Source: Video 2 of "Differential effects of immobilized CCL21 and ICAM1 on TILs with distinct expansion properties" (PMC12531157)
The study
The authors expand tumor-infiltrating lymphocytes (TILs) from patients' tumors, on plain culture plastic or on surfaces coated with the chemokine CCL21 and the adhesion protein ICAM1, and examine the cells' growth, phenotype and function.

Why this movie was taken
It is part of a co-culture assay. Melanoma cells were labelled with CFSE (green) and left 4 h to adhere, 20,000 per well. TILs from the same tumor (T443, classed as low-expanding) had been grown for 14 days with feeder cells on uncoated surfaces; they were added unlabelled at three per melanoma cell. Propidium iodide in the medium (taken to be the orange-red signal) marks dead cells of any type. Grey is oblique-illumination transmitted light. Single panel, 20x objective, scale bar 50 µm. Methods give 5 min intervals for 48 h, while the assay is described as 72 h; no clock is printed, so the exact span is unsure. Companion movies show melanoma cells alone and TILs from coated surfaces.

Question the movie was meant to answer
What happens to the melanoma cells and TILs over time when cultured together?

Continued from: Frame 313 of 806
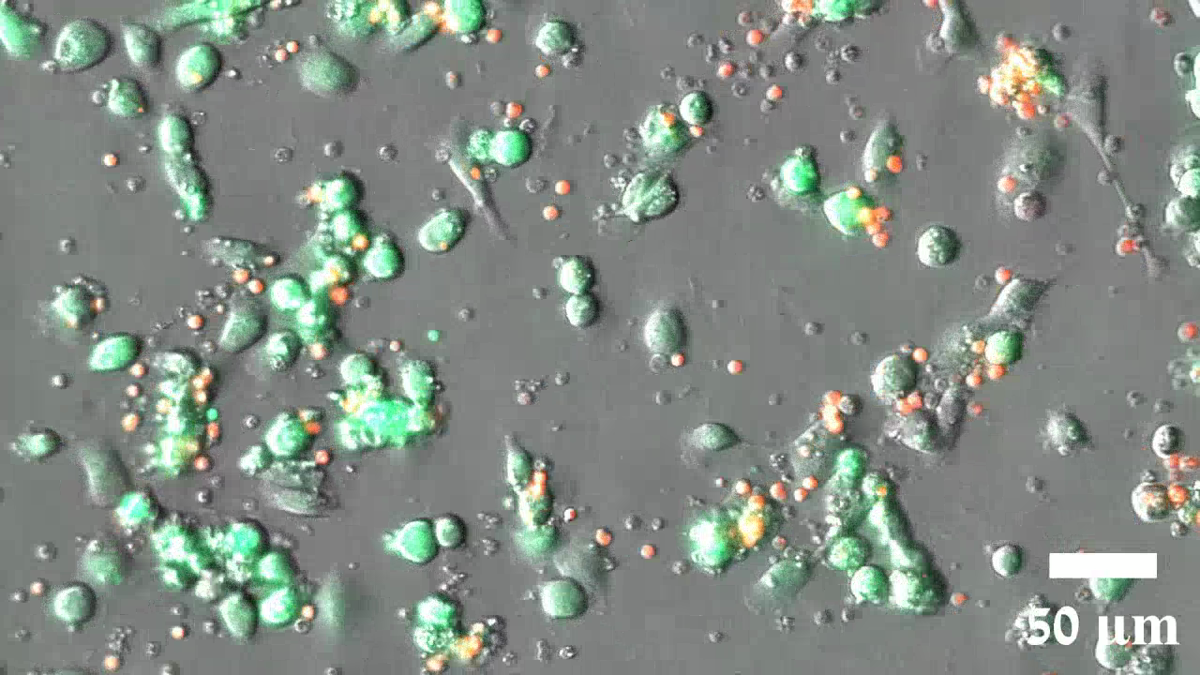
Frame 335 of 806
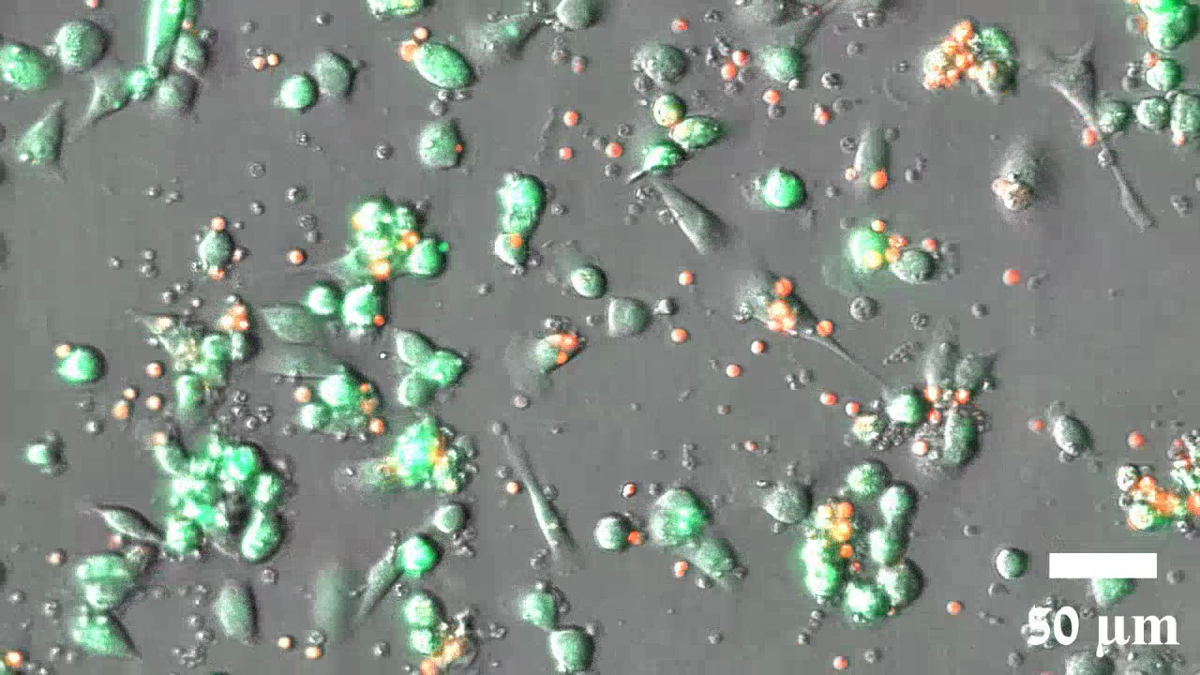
The melanoma cells pull their aggregates tighter and enclose small cells within them. The large lower clump opens into an arch around a heap of CFSE-negative small cells, then closes into a compact mass within about 110 min. On the opposite side, two clusters join, partly separate, then pack into a ring around propidium iodide-positive small cells. Contractile aggregation could sweep in dead cells this way; living TILs inside could also gain contact, but I cannot see that.

The coated column looks less like a killing site: one of its cells flattens, stretches toward the lower clump and keeps CFSE. The irregular propidium iodide patch noted earlier now resolves into discrete small bodies on a CFSE-positive cell, favouring packed dead small cells over a dying target.

One small CFSE-positive sphere reverses course and ends beside a cluster, compatible with slow crawling or drift. A round, granular body about 14 µm across, faintly propidium iodide-positive, lies against a dim, spread melanoma cell and stays beside it. It could be a dead melanoma cell or a large feeder cell, but a similar body was already present in the first frame, so it is not evidence of a new kill.

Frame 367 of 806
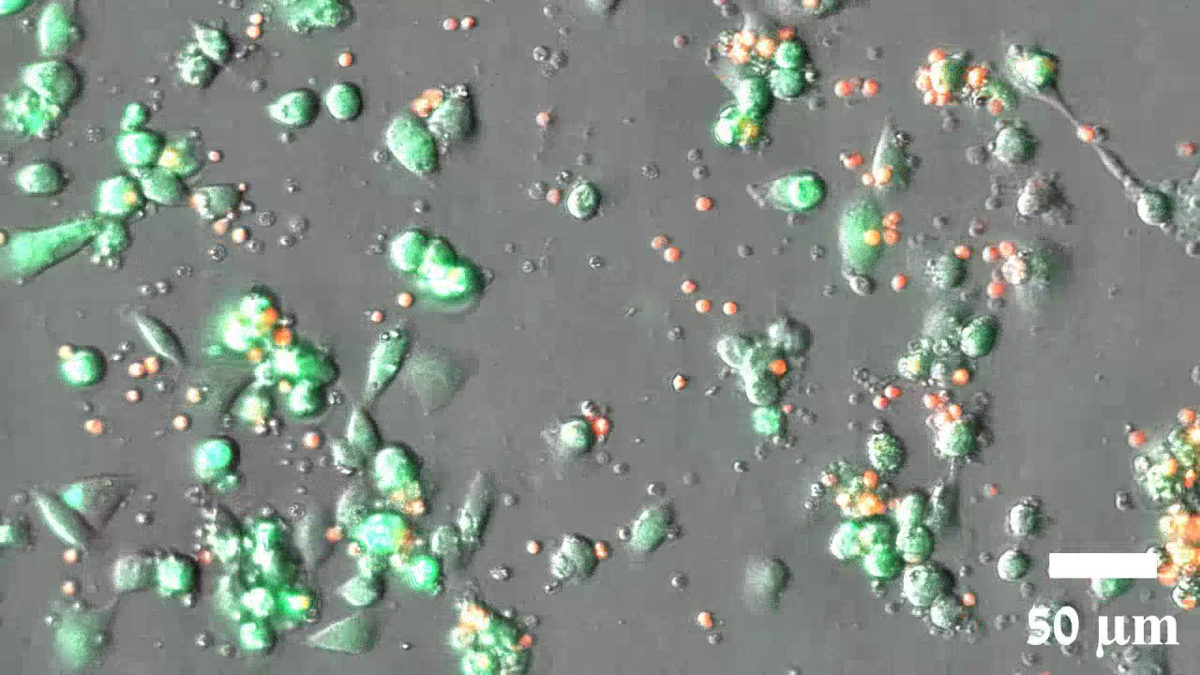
The melanoma cells exchange members between aggregates rather than dying in place. Over about 160 min, the large lower clump packs together, then stretches toward the coated column. A thin bridge from that column reaches the cluster above, and when it parts, some cells end up with the upper cluster while the lower clump retracts, leaving one rounded CFSE-positive cell behind. Pulling along contacts, with weak junctions giving way, probably drives this.

The ring around propidium iodide-positive small cells opens within about 25 min, so that enclosure was brief. An elongated cell carrying dead small cells stretches toward another cluster, which later bears similar cells while others lie strewn along its path, again fitting passive transport.

The small CFSE-positive sphere rides with the upper cluster for most of the interval, so it is attached, whether as fragment or TIL. The granular, faintly propidium iodide-positive body shifts tens of micrometres together with the spread melanoma cell beside it, which keeps its low CFSE and excludes the dye; the living cell probably carries the dead one. No spreading lysis is visible.

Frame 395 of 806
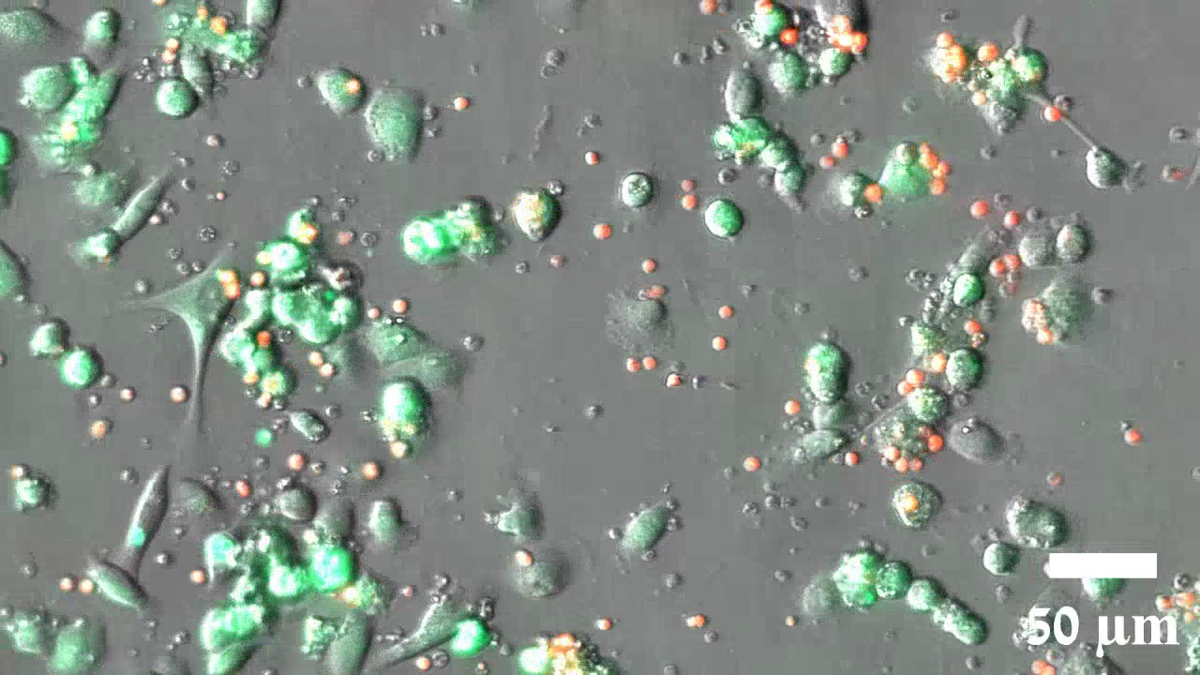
The melanoma cells still balance spreading against cohesion, and their targets remain largely intact. Over about 140 min, a cell beside one aggregate spreads into a thin sheet, then narrows into a branched body with a long tail, as expected when protrusions anchor and the rear pulls taut. It keeps adherent propidium iodide-positive small cells along its edge, again fitting passive attachment. The aggregate itself curls into a ring around small cells, then opens within about 25 min. Across the field, the compact lower clump unfolds into a chain of CFSE-positive cells, while separate clusters line up above it.

A roughly 7 µm CFSE-positive sphere moves about 35 µm through open space. For part of the way it blurs into a wide faint ring while its neighbours stay sharp, then sharpens again, so it probably lifts off the surface and settles back. That favours a loose fragment or detached cell drifting in the medium over a TIL crawling on the plastic.

A dim, granular cell becomes visible among dead small cells; it may be injured, thinly spread or newly settled. It does not fill with propidium iodide, so lytic TIL killing remains unproven.

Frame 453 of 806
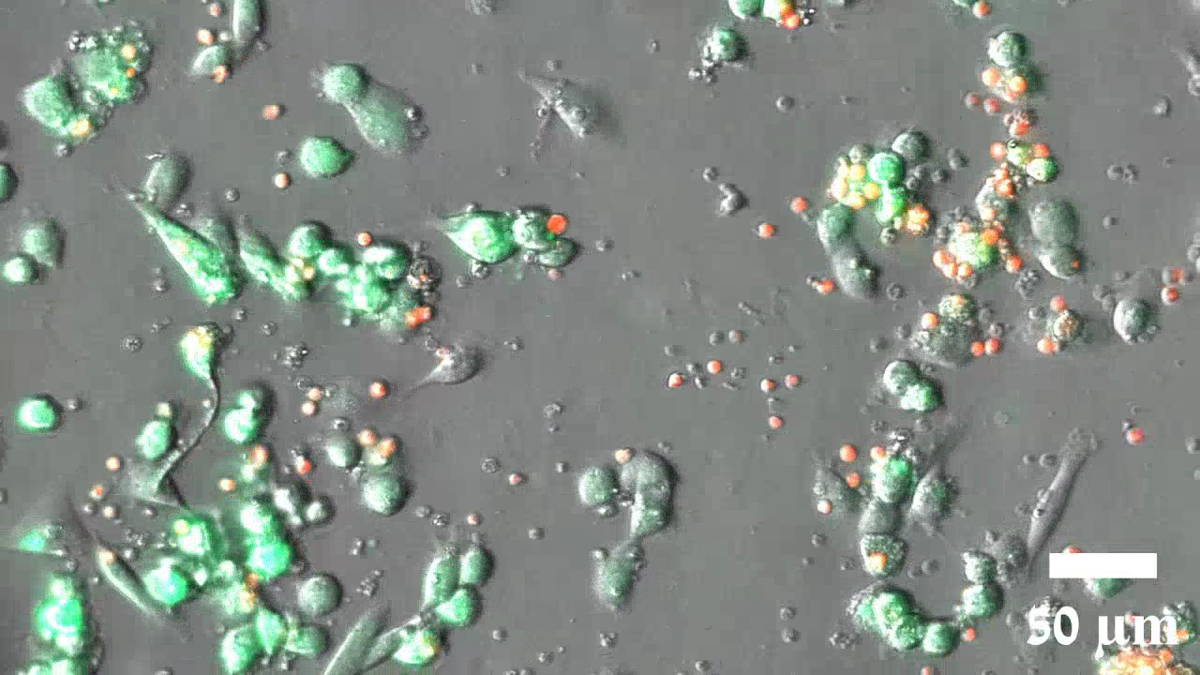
The melanoma cells keep hauling one another through long, contractile processes, with no visible loss of targets to TILs over nearly 5 h. The branched, spread cell pulls its body into a compact teardrop within about 50 min, yet its tail stays roughly 60-75 µm long. The neighbouring aggregate later moves off as a chain, while the tail ends in a small spread foot beside the lower cluster. Probably the rear stays anchored there while cortical tension rounds the body.

Across the field, a thin process links a rosette of propidium iodide-positive small cells to a column of melanoma cells coated with similar bodies; the rosette then stretches toward it, again fitting towing. Dead small cells in open ground barely move over the same period, which supports passive carriage elsewhere.

The dim, granular cell among them crawls about 90 µm toward the aggregates, spreading and retracting a thin lamella and carrying a few small bodies, some propidium iodide-positive, at one edge. It ends as a tailed cell that still excludes the dye. A cell that keeps protruding and dragging cargo is alive, so the injury reading fails. Productive TIL killing remains unproven.

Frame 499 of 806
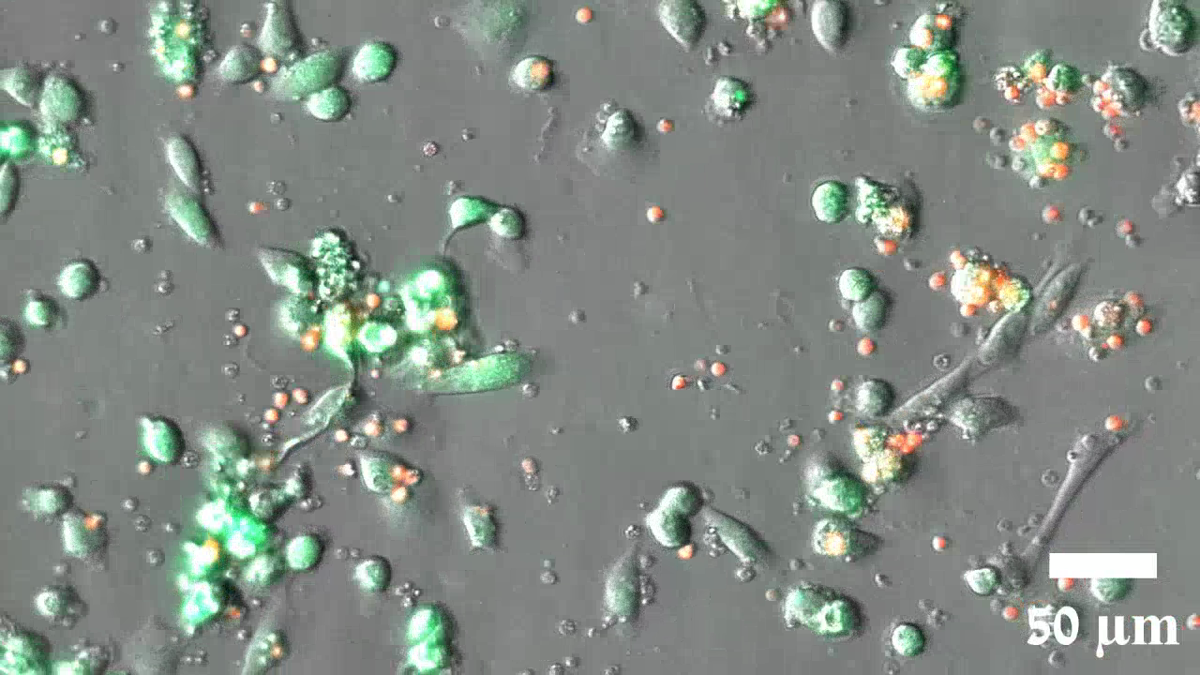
The melanoma cells keep condensing their aggregates over about 3.8 h (at 5 min per frame). The chain gathers around the teardrop cell and becomes a compact mass, while the cluster below also tightens. A thin process still links the two, and late on a CFSE-positive spindle body lies along it. The anchored foot I described may therefore have been a second cell rather than the teardrop's own rear. Across the field, the lower arch breaks into single cells and pairs, while elongated cells link into a chain over 100 µm long, so contraction and dispersal run side by side.

The best injury candidate is a berry-like cell at the edge of the compact mass, knobbly for about 75 min. Blebbing or a coat of small cells would both fit; it excludes propidium iodide. Elsewhere, propidium iodide merges over one CFSE-positive cell ringed by dead small cells, so a dying target cannot be excluded. Most targets remain intact.

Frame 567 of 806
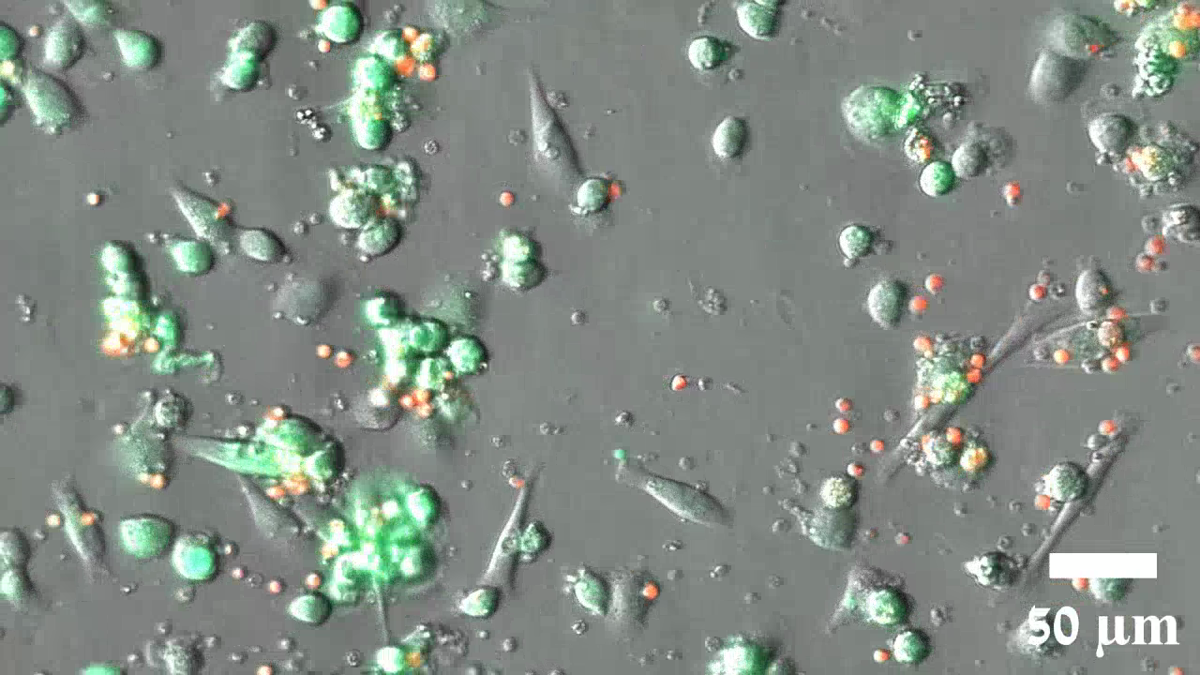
The melanoma cells pull their compact mass apart over about 5.7 h while the clump below packs into a rounded mass, so cohesion stays local. One part withdraws as a tight cluster and another leaves the opposite way. Between the masses, a CFSE-positive cell stretches into a long spindle, then shortens and thickens as it parts from the upper cluster, carrying dead small cells at one end. Contraction against anchored contacts probably drives this.

The berry-like cell probably left with the departing cluster, which stays knobbly but retains CFSE and excludes propidium iodide; this argues against progressive death, whether the knobs are attached small cells or surface blebs. The merged propidium iodide I called a possible dying target now separates into small bodies around a granular CFSE-positive cell, weakening that reading.

A small CFSE-positive sphere crosses open space, pauses, then moves on to the tip of a melanoma cell, about 75 µm in its last hour. Most nearby dead small cells stay put, but at least one elsewhere drifts about 37 µm in 70 min, and the sphere stays round and only about 4-5 µm wide, smaller than the free small cells. A drifting fragment and a dye-carrying TIL both remain possible, and no kill is seen.

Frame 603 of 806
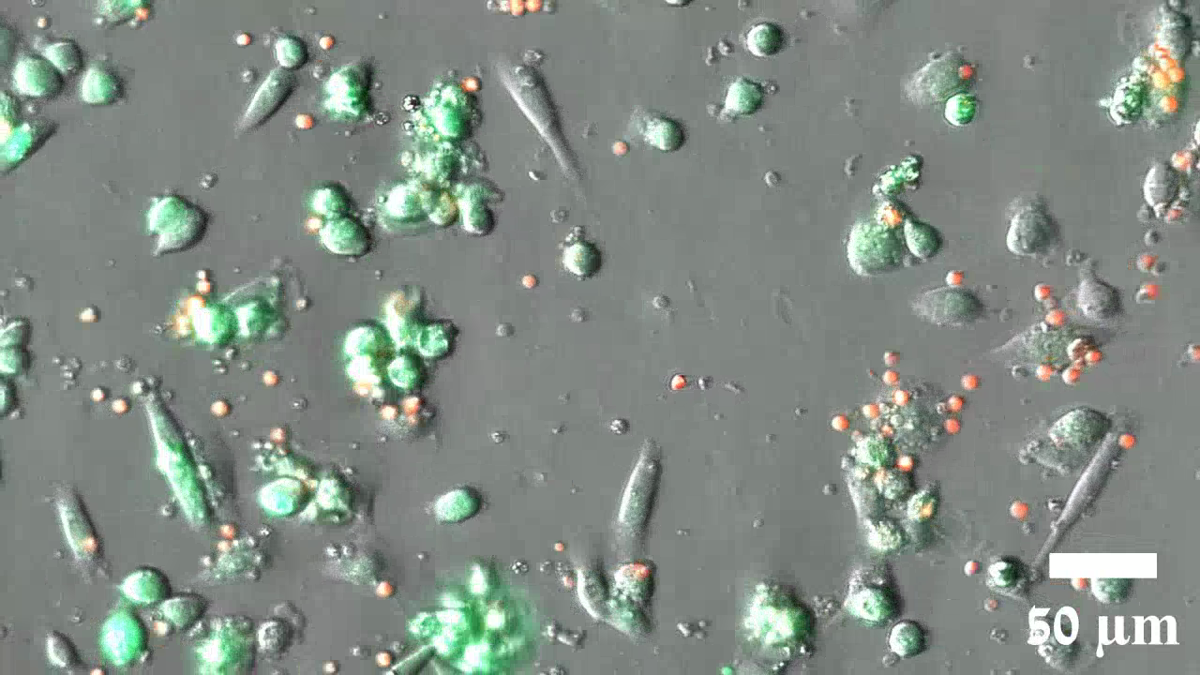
The melanoma cells tow their aggregates apart over about 3 h, with no visible wave of death. The large clump shifts roughly 60-70 µm along the thin process that already linked it to cells below and joins them there, while a fine strand stretches out behind it. The process probably served as an anchored contractile cable. Two clusters above merge into a chain, then separate within about 30 min. A CFSE-positive spindle leaves its cluster and elongates, carrying small cells.

The small CFSE-positive sphere leaves the melanoma cell it had touched within about 30 min and follows a winding path of over 100 µm. It does not move alone: a propidium iodide-positive small cell crosses about 75 µm of the same open ground in an hour and a loose clump of unlabelled cells also shifts, while other dead cells, probably stuck down, stay still. Dead cells can therefore drift this fast here, and the crawling-TIL reading is not strengthened. The touched cell shortens, then elongates again and excludes propidium iodide, so this contact was not lethal in the time seen.

One melanoma cell briefly carries a diffuse propidium iodide haze, but much of it fades within about 30 min. A dead nucleus should stay stained, so overlying dead small cells are likelier.

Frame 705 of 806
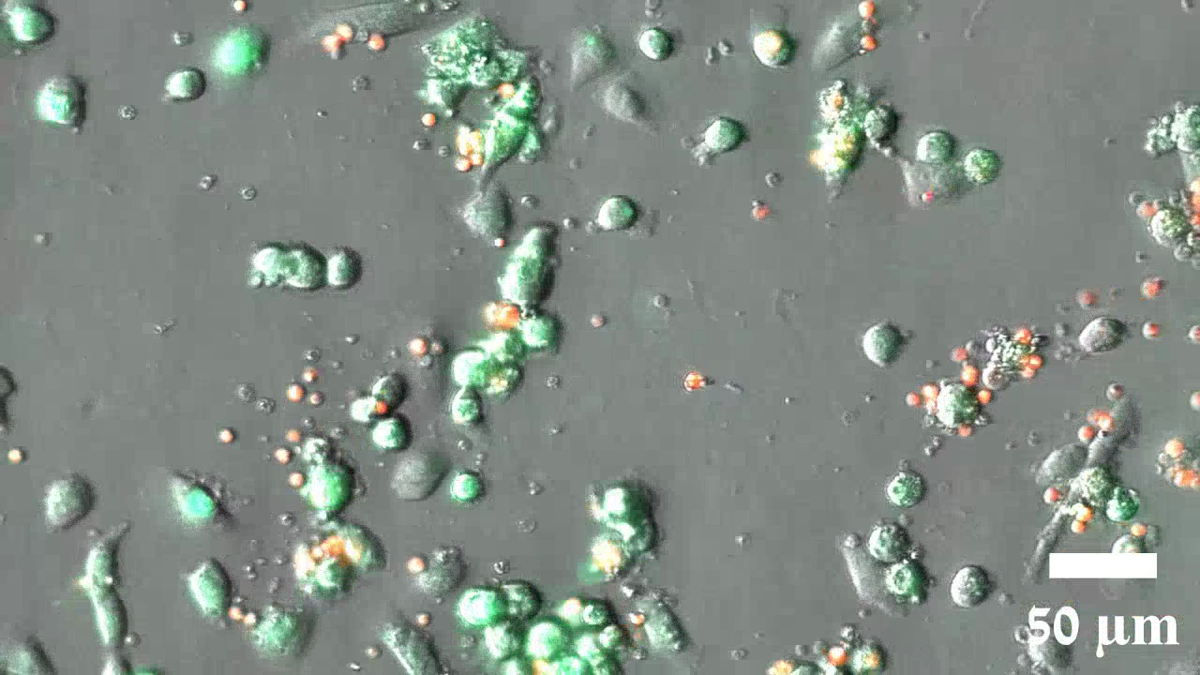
The melanoma cells keep pulling aggregates apart and rejoining them over about 8.5 h, without a visible wave of death. The central clump unrolls into a chain within about 85 min, splits, then regroups. A spindle-shaped cell below reaches it with a thin process and draws alongside, in line with a second spindle. About 85 min later the spindles are gone from there: a rounder CFSE-positive cell lies lower down, and a few rounded cells remain stranded. Contractile pulling on weak junctions probably explains this.

An isolated pair of rounded cells becomes three by recruitment rather than division. Two cells leave the neighbouring cluster, one of them a thin spread cell that retracts and rounds, and dock on the pair within about 20 min. The smaller member of the original pair is then squeezed into an irregular CFSE-positive mass on its partner's flank. It excludes propidium iodide, so whether it is compressed, engulfed or dying is unclear.

The best injury candidates are two spread cells carrying dead small cells, which appear to become compact and granular within about 4-5 h and stay so. Rounding could reflect TIL-induced damage or simple detachment. One still holds clear CFSE, and propidium iodide stays in discrete adherent bodies, so lytic killing remains unproven.

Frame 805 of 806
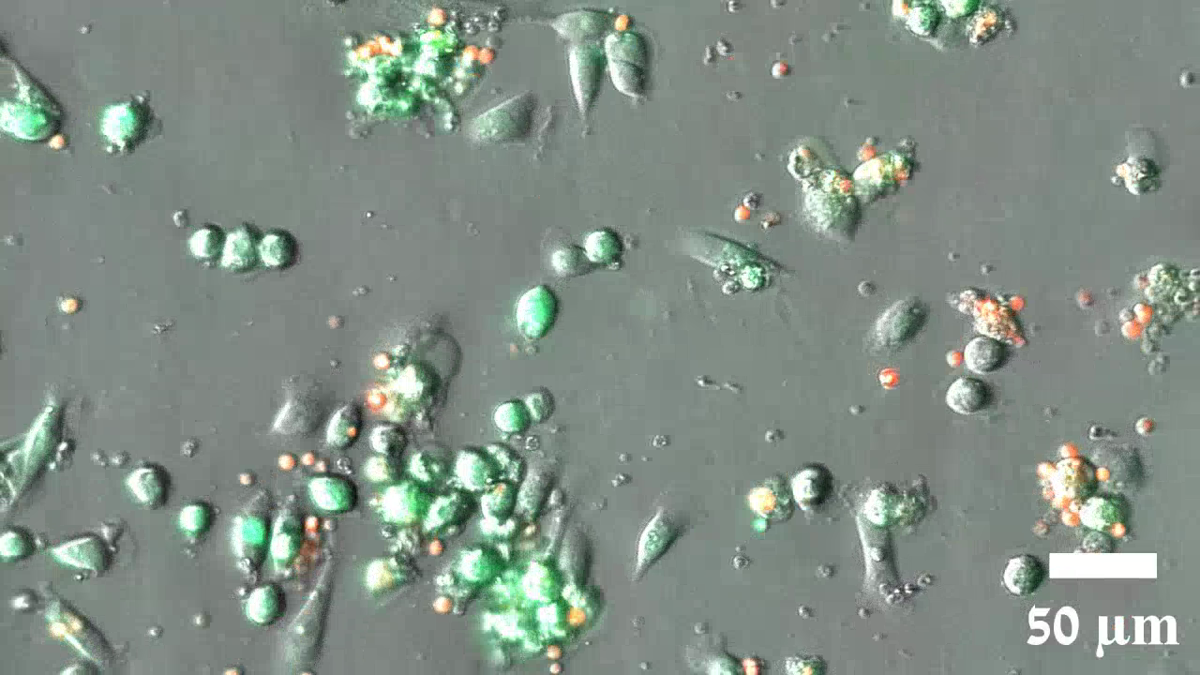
The melanoma cells finish as they began, mostly attached, mobile and CFSE-retaining, so these TILs have not visibly cleared them. Over about 8.3 h the central cluster contracts, opens into an arch, repacks and shifts toward the lower clump, finally merging with it; contractile pulling again probably drives this. Many melanoma-sized cells now carry little CFSE yet exclude propidium iodide, as expected from division, dye turnover or thin spreading.

The two injury candidates diverge. One keeps CFSE and moves about 75 µm with its coat of dead small cells, weakening a death reading. The other barely shifts; about 4 h into the interval it shrinks, and its separate propidium iodide spots merge into one stained body. The stained area does not grow, so packing of dead small cells remains possible.

Another CFSE-positive cell holds a compact propidium iodide-positive mass about 10 µm across throughout, wider than most single dead small cells, with a CFSE-positive bleb beside it. Dim neighbours that exclude the dye drag it about 80 µm. It too could be a dead target or clustered, even engulfed, small cells; no TIL cause is shown for either.

Sparse killing fits weak recognition or too few live TILs; this movie alone cannot separate them.

